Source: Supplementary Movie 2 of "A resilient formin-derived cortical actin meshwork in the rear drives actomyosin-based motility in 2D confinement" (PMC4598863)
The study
The authors work on the actin cortex of Dictyostelium discoideum amoebae. They look at where a formin (a protein that starts and elongates actin filaments), formin A (ForA), sits in cells, and test what it does in the cortex and in cell movement.

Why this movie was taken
It is part of the basic description of where ForA is found. Growth-phase cells lacking their own forA gene express GFP-ForAΔDAD, a constitutively active form without the C-terminal autoinhibitory domain. A migrating cell was imaged live by confocal microscopy (488 nm excitation) in buffer on a glass-bottom dish, without compression under agar. The display is a tilted surface plot, not an ordinary image: the two floor axes are position in the field (48.7 µm each), and height and pseudo-colour both show GFP intensity on an 8-bit scale (0 to 255). Height is not cell thickness. One panel, 100 frames; printed clock in min:s, 00:00 to 23:06, which works out at about 14 s per frame. The caption gives a 10 µm scale bar, but none is evident in the two frames checked.

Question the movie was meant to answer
How is active ForA distributed in a migrating cell, and does this distribution change over time?

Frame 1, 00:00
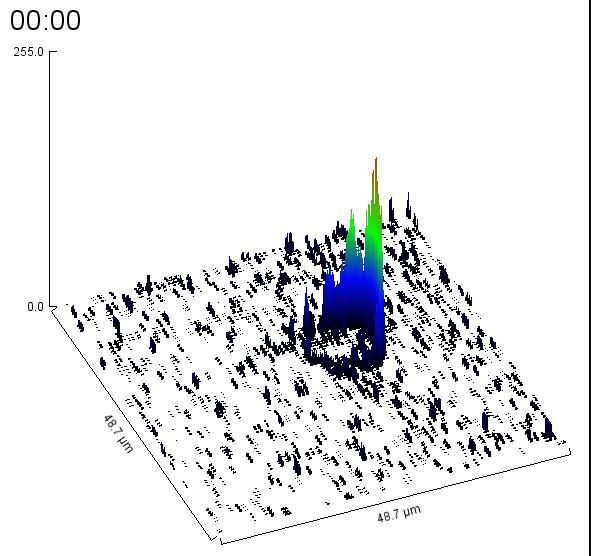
A single Dictyostelium amoeba crawls by coupling actin assembly at its leading edge to contraction of the actin-myosin II cortex, the thin filament layer under the membrane that holds the rest of the cell in shape. Formins such as ForA nucleate and elongate unbranched filaments, whereas the Arp2/3 complex makes the branched networks typical of protrusions. Diaphanous-type formins are normally held folded by their C-terminal DAD until a Rho-family GTPase opens them. Here the DAD is missing and the cell has no native ForA, so the pattern reports where open ForA settles when autoinhibition no longer restrains it, and whether other cues still confine it.

At this moment active ForA is cortical and strongly polarized. GFP-ForAΔDAD forms a ring roughly 10 µm across around an interior near background, so little of it appears to be free in the cytoplasm. One arc of cortex carries nearly all the signal, with two sharp maxima, the taller above half scale, while the opposite cortex is barely above noise. Losing autoinhibition has therefore not spread ForA evenly; probably a local membrane lipid or binding partner retains it. One frame cannot show whether this arc is front or rear; the direction of travel will tell.

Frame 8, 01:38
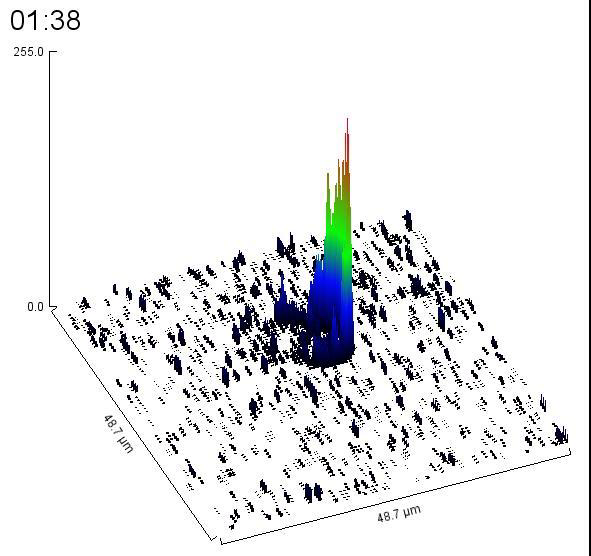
The direction of travel now answers the open question: active ForA marks the rear cortex. The cell moves away from its bright arc, with the dim side leading. GFP-ForAΔDAD at the rear first weakens to about half by 00:42 and stays in separate maxima until about 00:56, while the dim front edges forward. The rear then follows, advancing roughly 3-4 µm by 01:38, and ForA gathers from a broad arc into one compact cluster, with its maximum only a little above the starting value.

Active ForA therefore builds up where the cell is pulling itself in, not where it protrudes. Probably it supplies unbranched filaments that strengthen the rear cortex against myosin II contraction and internal pressure; this movie shows neither actin nor myosin. The brightening could be new recruitment from the cytoplasm or flanks, or shrinking rear membrane crowding bound ForA together; more cortex entering the confocal plane could also contribute.

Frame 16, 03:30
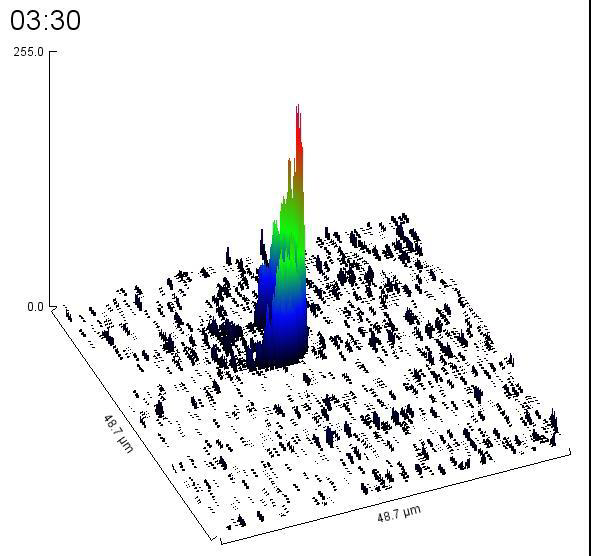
Active ForA stays at the rear as the cell travels, so its polarity is a lasting property of this cortex rather than a one-off response to retraction. The rear arc advances about 6 µm in under two minutes, more than half the cell's length, and GFP-ForAΔDAD moves with it while the leading cortex stays close to background. The cluster is therefore not fixed to a site on the glass: ForA must either ride forward with the rear cortex or keep unbinding and rebinding there, which this movie cannot separate.

The amount and spread still vary. Around 02:34-02:48 the rear advances more slowly, the peak falls modestly, and signal extends along the adjoining flank; by 03:30 the rear has moved on and ForA is concentrated again, slightly above its 01:38 level. This repeats the earlier weakening and gathering, and probably reflects cycles of cortical relaxation and contraction, although changes in focus could contribute.

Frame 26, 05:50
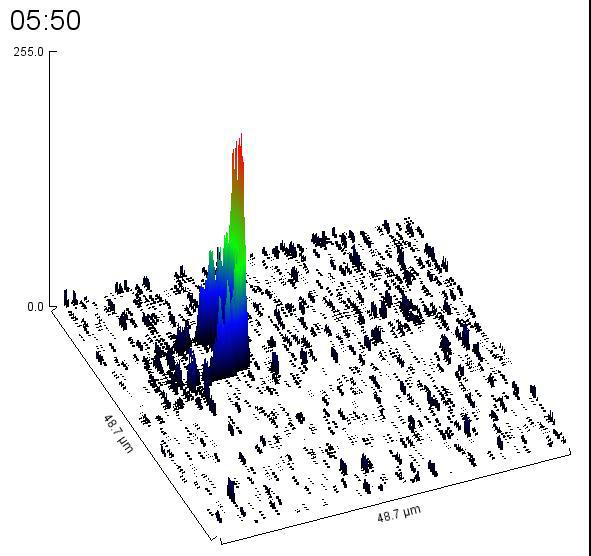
The cell goes through its clearest cycle of front extension and rear retraction so far, and active ForA at the rear disperses and regathers with it. The GFP-ForAΔDAD peak falls by about 40% between 03:30 and 04:40, in two drops with a small rebound at 04:12, and the signal then lies along a lower, broader arc. Between 04:12 and 04:40 the cell also lengthens, its faint front moving out farther than its rear. From 04:40 the rear speeds up, covering about 5 µm in 70 s against 3 µm in the preceding 70 s, and after a last low at 04:54 ForA regathers into a tall cluster close to its 03:30 level.

The flank keeps its signal while the peak falls, so a focus change alone is an unlikely explanation. ForA probably spreads as the cortex stretches and is concentrated as the rear contracts, though unbinding and fresh recruitment would look similar. The peak has largely recovered by 05:22, while the rear is still advancing, so ForA gathers during retraction rather than only after it.

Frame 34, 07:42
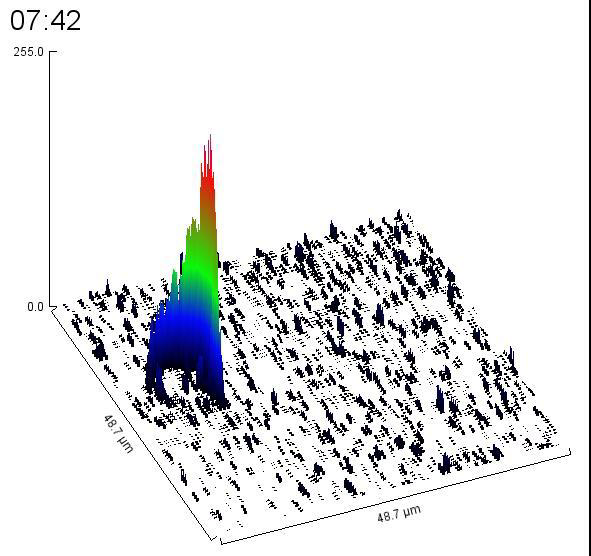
The cell appears to turn, and active ForA's polarity turns with it. At 05:50 ForA was concentrated at the old rear, with weaker signal along both adjoining flanks. From 06:46 it extends along one flank as a continuous wall of cortex, while the other flank fades and becomes part of the dim, open side of the ring. By 07:42 the ring has moved both along its earlier path and toward that dim side, so the strengthened flank now forms much of the rear. The rear is apparently re-specified by gradual extension around the cortex rather than by loss and rebuilding of the cluster.

The GFP-ForAΔDAD peak stays high throughout, narrowing around 07:00 and broadening by 07:28-07:42 without becoming lower. Spreading by cortical stretch alone should have diluted it, so fresh recruitment probably contributes here, although more cortex entering the focal plane could look similar. Whether ForA's shift guides the turn or follows it is not resolved.

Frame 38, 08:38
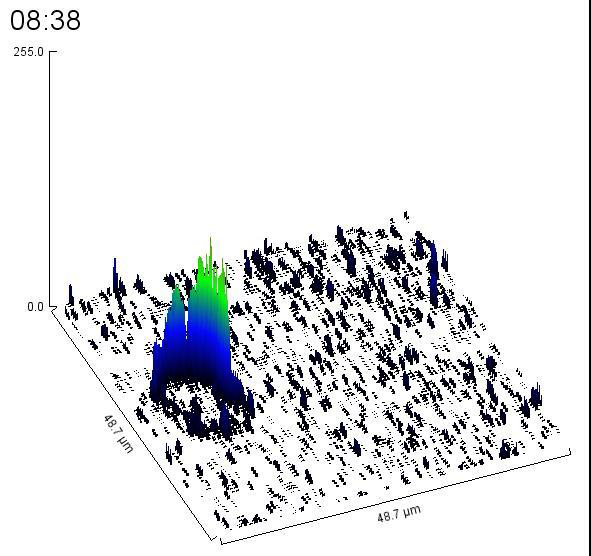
The turn takes hold as the cell starts another extension phase: the rear now moves roughly at right angles to the cell's original path, and active ForA stays on it, in what was a flank before 06:46. The leading cortex remains faint but moves out several micrometres, while the rear follows by only about 2 µm, so the cell lengthens as it did before 04:40. The GFP-ForAΔDAD peak falls by about 15% from 07:42 to 08:24, although the front is already advancing. It then drops by about a quarter within 14 s, leaving a lower, broader rear arc with a dip between two maxima.

Much of the loss thus comes late, as one step, which does not fit simple dilution by steady cortical stretch well. More likely, a late relaxation of the rear lets ForA spread sideways or unbind. The neighbouring flank largely keeps its signal, so a uniform focus change is a poor explanation, but the drop rests on one frame. Even during extension, ForA does not build up at the advancing front, consistent with a role in the rear cortex rather than protrusion.

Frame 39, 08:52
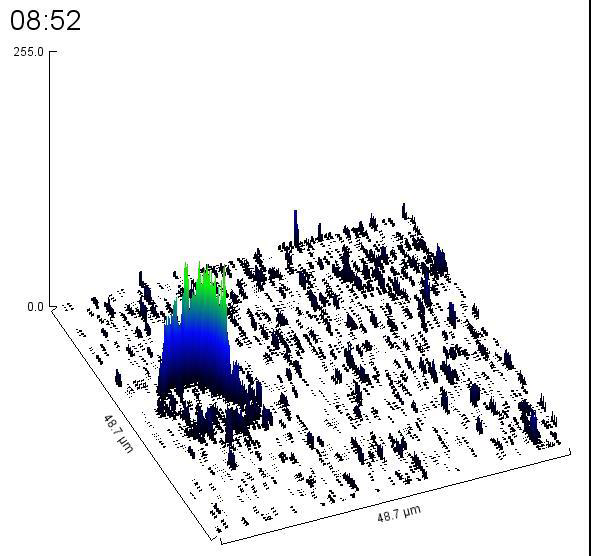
Active ForA stays spread along the rear cortex instead of regathering, so the sharp fall seen at 08:38 was a real redistribution and not a single-frame fluctuation. The GFP-ForAΔDAD peak is slightly lower still, but the dip between the two maxima has partly filled, leaving a more even wall across the rear. ForA has probably spread sideways within the cortex or exchanged through the cytoplasm to bind more evenly; the movie cannot separate these.

The rear has meanwhile begun to follow, advancing roughly 2 µm, while the dim cortex pushes out by about as much beside one end of the bright arc, and the front opposite the rear barely moves. The cell therefore shortens and broadens toward that side, perhaps the start of another turn. ForA remains near background where the cortex bulges. A modest rear advance evidently does not need a compact ForA cluster first, in keeping with gathering during retraction.

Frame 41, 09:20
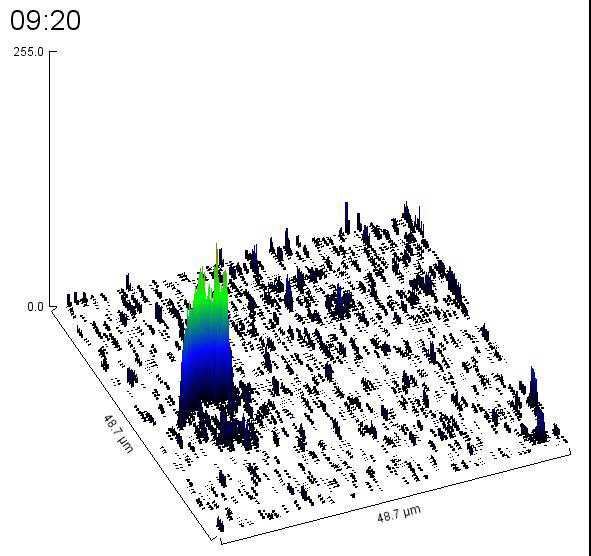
The cell now retracts its rear, and active ForA starts to regather during the movement rather than before it. The middle of the rear arc advances roughly 3 µm in 28 s, while one end swings in by about 5 µm and the other hardly moves. The faint leading cortex gains much less ground, so the cell becomes more compact. The side bulge seen at 08:52 has not grown, but the end that swings in is the one away from it, so the rear arc is rotating to face away from the bulge and a second turn remains possible.

GFP-ForAΔDAD first disappears from the weak flank by 09:06, with the peak unchanged; the bright arc then narrows from about 10 to 7 µm by 09:20. Its general level rises only modestly, and the tallest point is a single narrow spike. A narrower arc that is only slightly brighter fits existing cortical ForA being crowded together as the rear contracts, with no need for strong new recruitment, although the tilted plot does not allow total signal to be measured. Recovery is incomplete, still below the level before 08:24.

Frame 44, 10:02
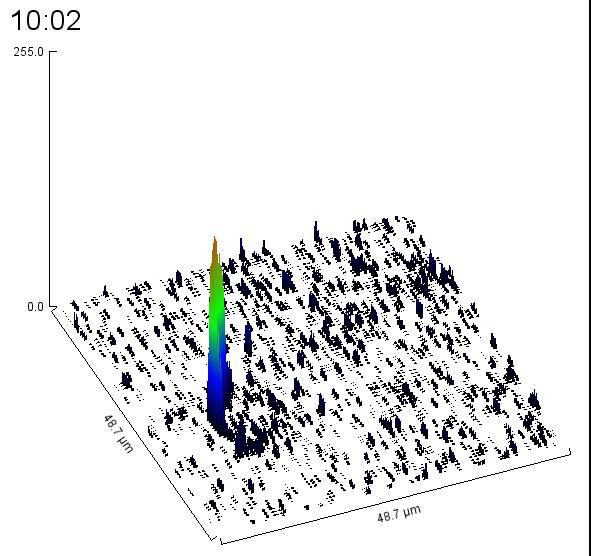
The rear arc keeps swinging round as it contracts, and active ForA gathers into a compact cluster on one side of the cell. By 09:34 the isolated spike seen at 09:20 has gone and the arc is shorter, with no general rise. The GFP-ForAΔDAD maxima then merge, and the peak climbs from about 140 to 175 on the 255 scale by 10:02. The end of the rear that was already swinging in pauses until 09:48, then moves inward about 2 µm in 14 s. The faint leading cortex gains less, so the cell becomes more compact.

The arc shrinks throughout this rise, first from its other end and then from the swinging one, while the peak gains only about a quarter. Crowding of bound ForA by rear shrinkage could therefore account for the gathering, and some ForA may even be leaving; inward cortical flow or recruitment is possible but not needed. The remaining bright cortex now faces a new direction, along one side of the ring, so a second turn looks likely, though seeing the arc more edge-on exaggerates its narrowing.

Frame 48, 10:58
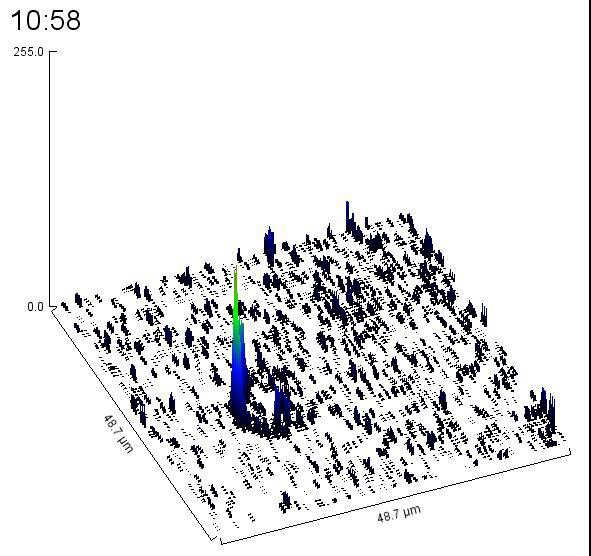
The cell completes a second turn, and active ForA again lies on the cortex facing away from the new path. The rear cluster now advances roughly at right angles to the path of 07:42-09:48 and nearly opposite to the original one, and by 10:58 the dim cortex has opened into a clear ring ahead of it. ForA has thus come round to the side that led the cell before 06:46.

At 10:16-10:30 the cell is at its most compact and the rear advances only about 0.6 µm per 14 s. The GFP-ForAΔDAD peak edges up from about 175 to 180 and holds, so a tight cluster persists without fast retraction, but so small a rise is no evidence for continued recruitment. From 10:30 the peak declines to roughly 150 by 10:58, mostly in the last step, while the rear moves forward about 2 µm. The cluster does not broaden into a wide bright arc as it did at 08:38. ForA probably unbinds or spreads thinly around the flank, where a low patch appears beside the cluster, barely above the noise; a focus shift could contribute. The main pool remains at the rear.

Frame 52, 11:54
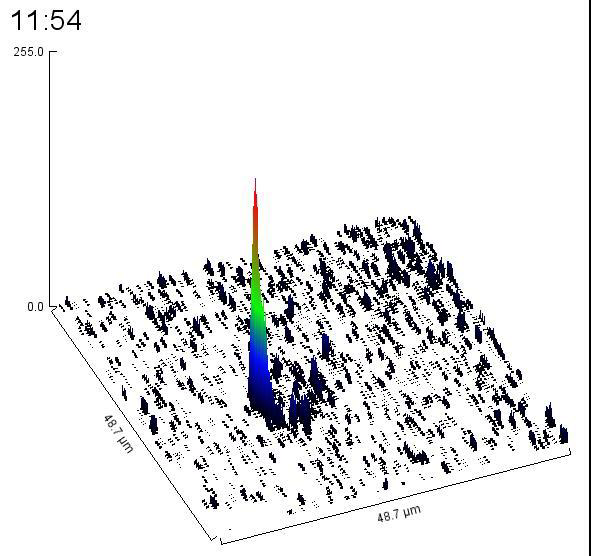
Active ForA completes another cycle of loosening and regathering, this time while the rear advances steadily. The GFP-ForAΔDAD peak keeps falling, from about 150 to 100 by 11:26, and splits into neighbouring maxima along the rear and adjoining flank. The broadening I found missing at 10:58 therefore comes late, which favours some lateral spreading of ForA. Within the next 14 s the maxima give way to one tall cluster near 185, rising to about 210 by 11:54, while a lower shoulder persists along the flank.

The rear moves roughly 3 µm over the 56 s without a clear burst, and the faint front keeps pace, so the cell does not obviously shrink as ForA concentrates. Crowding by whole-cell retraction is thus a weak explanation for this near doubling. More likely, local cortical flow pulls bound ForA together or new ForA is recruited from the cytoplasm, though a focus shift could exaggerate the rise. The polarity itself is unchanged.

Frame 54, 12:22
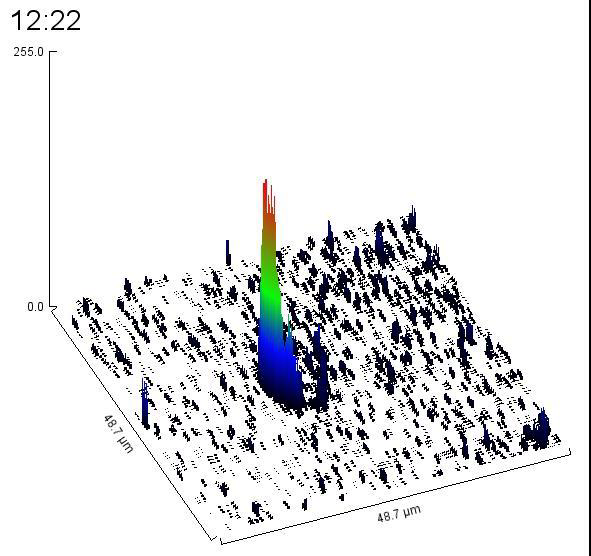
The rear keeps moving forward with active ForA massed along it, now in a broader cluster. The rear cortex advances roughly 3-4 µm in 28 s, faster than in the preceding minute. The GFP-ForAΔDAD peak ends near 200, about where it began. It dips to about 165 at 12:08, but a single narrow tip that recovers in one frame may be flicker. The more convincing change is in spread: by 12:22 the summit is several maxima side by side, and the low shoulder on the adjoining flank has filled into a solid wall ending at a gap, beyond which a weak patch remains.

Widening without a lower peak is hard to explain by sideways spreading or by crowding of a fixed amount of ForA. More ForA has probably bound the rear cortex from the cytoplasm or flowed in from dim regions, as I suggested at 07:42, though more rear cortex entering the focal plane could look similar. The front is too faint to tell whether the cell shortens.

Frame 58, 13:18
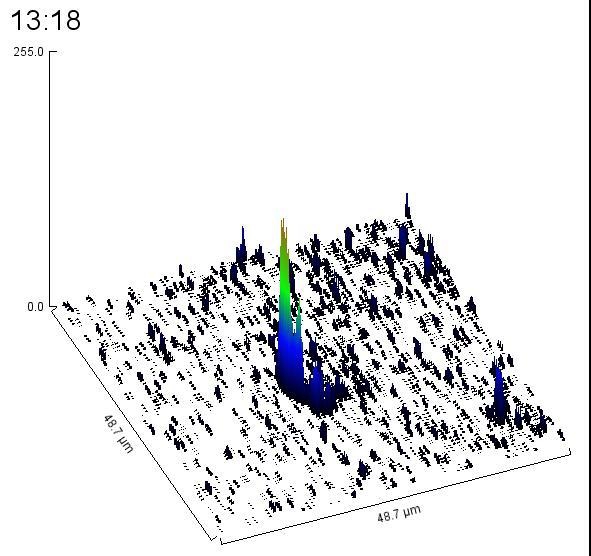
The rear finishes its advance and stalls, and active ForA narrows to a tighter cluster, then starts to loosen again. The rear cortex moves about 1.5 µm by 12:36, well under 1 µm in the next 14 s, then hardly at all. As it stops, the broad summit of 12:22 becomes one narrower cluster, and the solid wall on the adjoining flank sinks. The GFP-ForAΔDAD peak dips to about 185 at 12:36 and returns to about 205, no higher than before. The cluster therefore narrows without gaining height: ForA is probably leaving its edges and the flank, by unbinding or loss from the focal plane, rather than being drawn inward. The widening at 12:22 was brief and is weaker evidence for lasting recruitment than I suggested.

By 13:18 the peak has dropped to about 160, a side maximum stands apart, and low signal rises along the flank, closing the gap there. Local gain beside the drop favours sideways redistribution over focus loss, but it rests on one frame. The front is too faint to show whether extension has begun.

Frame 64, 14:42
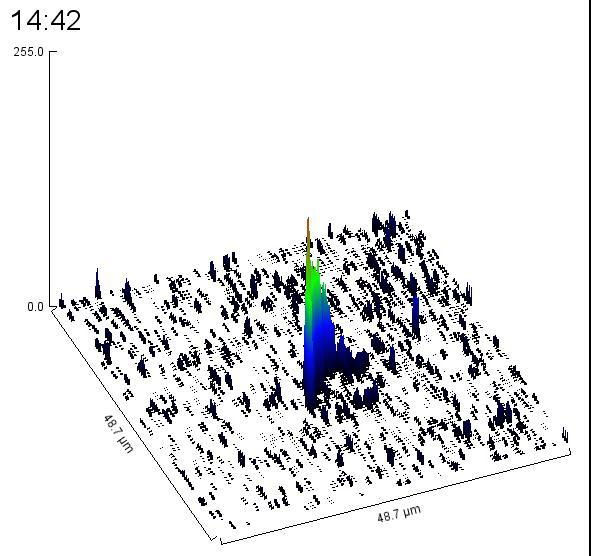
Active ForA completes another round of loosening and regathering, then shifts its weight from one flank of the rear to the other. The GFP-ForAΔDAD peak falls from about 160 to 90 by 14:00 and splits into several maxima, while the faint leading cortex moves out and the cell lengthens. This confirms the loosening suspected at 13:18.

By 14:14 one cluster near 160 has re-formed, although the rear has advanced less than 1 µm in those 14 s, and by 14:28 it stands near 180. As at 11:26-11:40, whole-cell retraction is too small to explain the jump; cortical flow or recruitment is more likely, though focus may exaggerate it.

From 14:28 the dim opposite flank rises into a sloping wall, while the flank that carried signal at 13:18 sinks to a low patch. This one-sided exchange argues against a uniform focus change and probably reflects ForA redistributing around the cortex. It resembles the re-specification at 07:42, so a turn toward the fading flank may follow.

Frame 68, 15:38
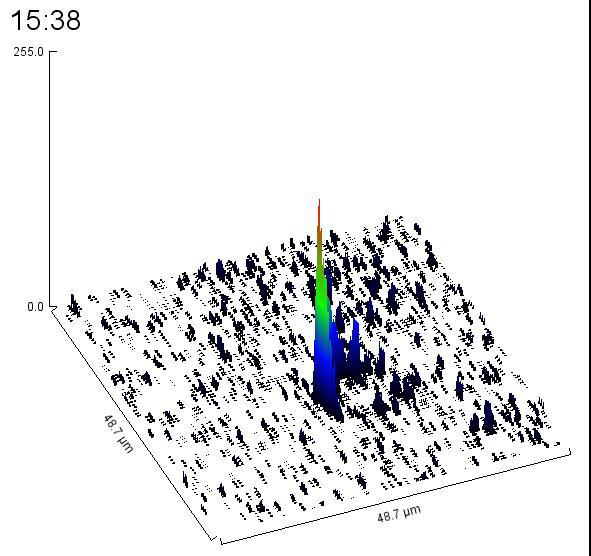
Active ForA holds a compact cluster at the rear for almost a minute while the rear itself creeps forward only 1-2 µm. The GFP-ForAΔDAD peak rises slightly, from about 170 to 190, and is steady from 14:56. Cortex that is barely retracting can therefore keep ForA concentrated, so the cluster is probably maintained by continued binding or inward cortical flow rather than by rear shrinkage.

The adjoining flank is much less stable: its wall breaks into low maxima by 14:56, rises beside the cluster at 15:10, then sinks to scattered peaks. Because the main cluster hardly changes meanwhile, ForA probably exchanges locally along the flank, though shifting contact with the focal plane could contribute.

By 15:38 the cluster's low edge reaches toward the opposite flank. ForA's shift at 14:42 has thus not consolidated, which weakens my prediction of a turn. Faint patches of leading cortex hint at extension but barely exceed the noise.

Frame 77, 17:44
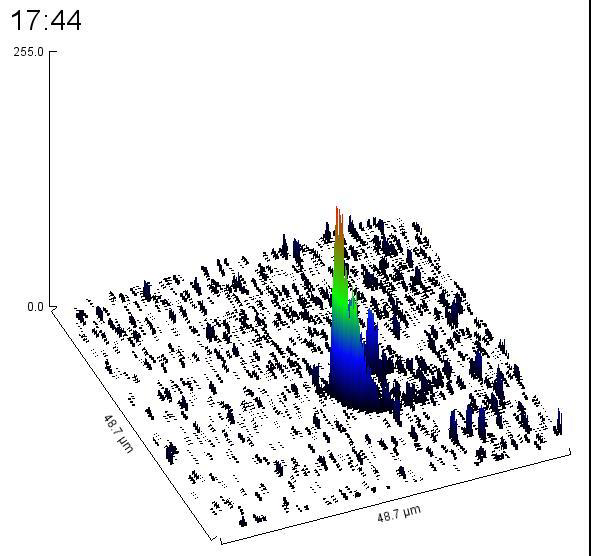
The rear stalls and active ForA loosens, then regathers mainly after the rear starts moving again. The rear does not advance measurably until about 16:48. Meanwhile the GFP-ForAΔDAD peak falls from roughly 190 to 110 by 16:34, when two maxima of similar height stand side by side. By 16:48 it has partly recovered, a broad wall covers the adjoining flank and low signal outlines the opposite one. The cluster I thought held without retraction therefore lasts only about a minute, and ForA probably spreads sideways as the rear cortex relaxes.

From 16:48 the rear moves about 2 µm. ForA wavers between about 130 and 150 until 17:30, then reaches about 185 by 17:44, so most of the regathering follows renewed advance, as at 09:20. The first flank shrinks to an isolated maximum while the opposite flank gains a continuous sloping wall. This reverses the shift of 14:42, when the first flank rose and the opposite one sank, and is hard to explain by uniform focus change. A turn could follow, but none is clear. The faint leading cortex still gains no lasting ForA.

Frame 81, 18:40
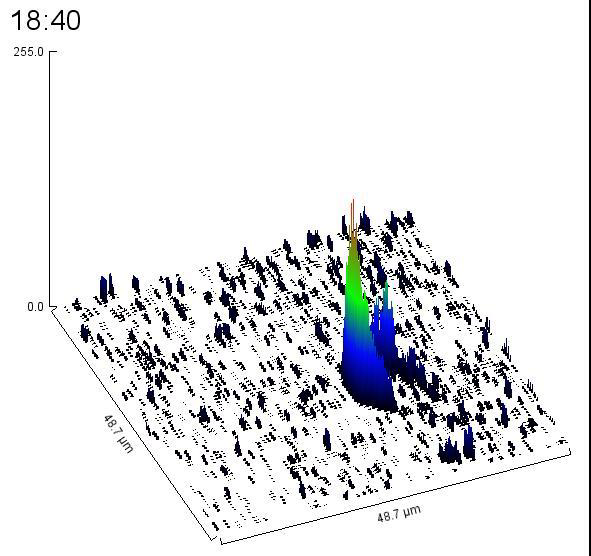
Active ForA loosens slightly while the rear pauses, then partly regathers as it moves again, a shorter and shallower repeat of the cycle before 17:44. The rear cortex hardly advances until 17:58, while the GFP-ForAΔDAD peak falls from about 190 to 155 and the cluster's base broadens. The rear then advances roughly 2 µm by 18:40, and the peak climbs only to about 170, with a still higher tip narrow enough to be flicker.

Unlike at 17:44, ForA now lines both flanks. The first flank, which held only an isolated maximum, gains several by 18:12 and a taller one by 18:40, while the opposite flank keeps its sloping wall. This weakens the idea that ForA's weight was shifting to one side ahead of a turn.

Both flanks hold signal as the peak recovers, so drawing ForA in from them is a poor explanation. Some recruitment from the cytoplasm is possible, but so modest a rise could also come from more cortex entering focus. The front stays near background.

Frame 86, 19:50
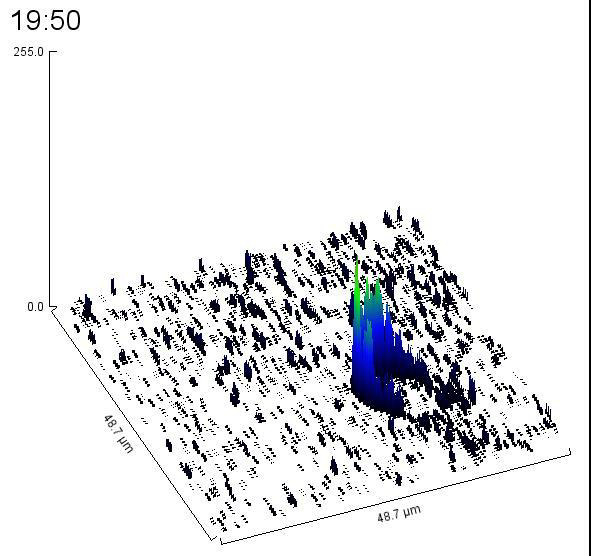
Active ForA loosens again along the rear cortex, and this time the rear's slow advance does not regather it. By 18:54 only a thin spike keeps its height, above a broader shoulder of lower maxima, and the GFP-ForAΔDAD peak, about 170 at the start, is near 140 by 19:50. The rear barely moves until 19:08, then creeps forward 1-2 µm. The partial regathering at 18:40 was therefore brief.

The two flanks behave oppositely. The first flank's scattered maxima merge into a continuous wall by 19:50, while the opposite flank becomes lower and more ragged. Gain beside loss argues against uniform focus drift and suggests that ForA spreads sideways or rebinds along the first flank as the rear cortex relaxes, though the finished wall rests on one frame.

Faint leading cortex now partly outlines the front ahead, perhaps an early extension, but holds little ForA.

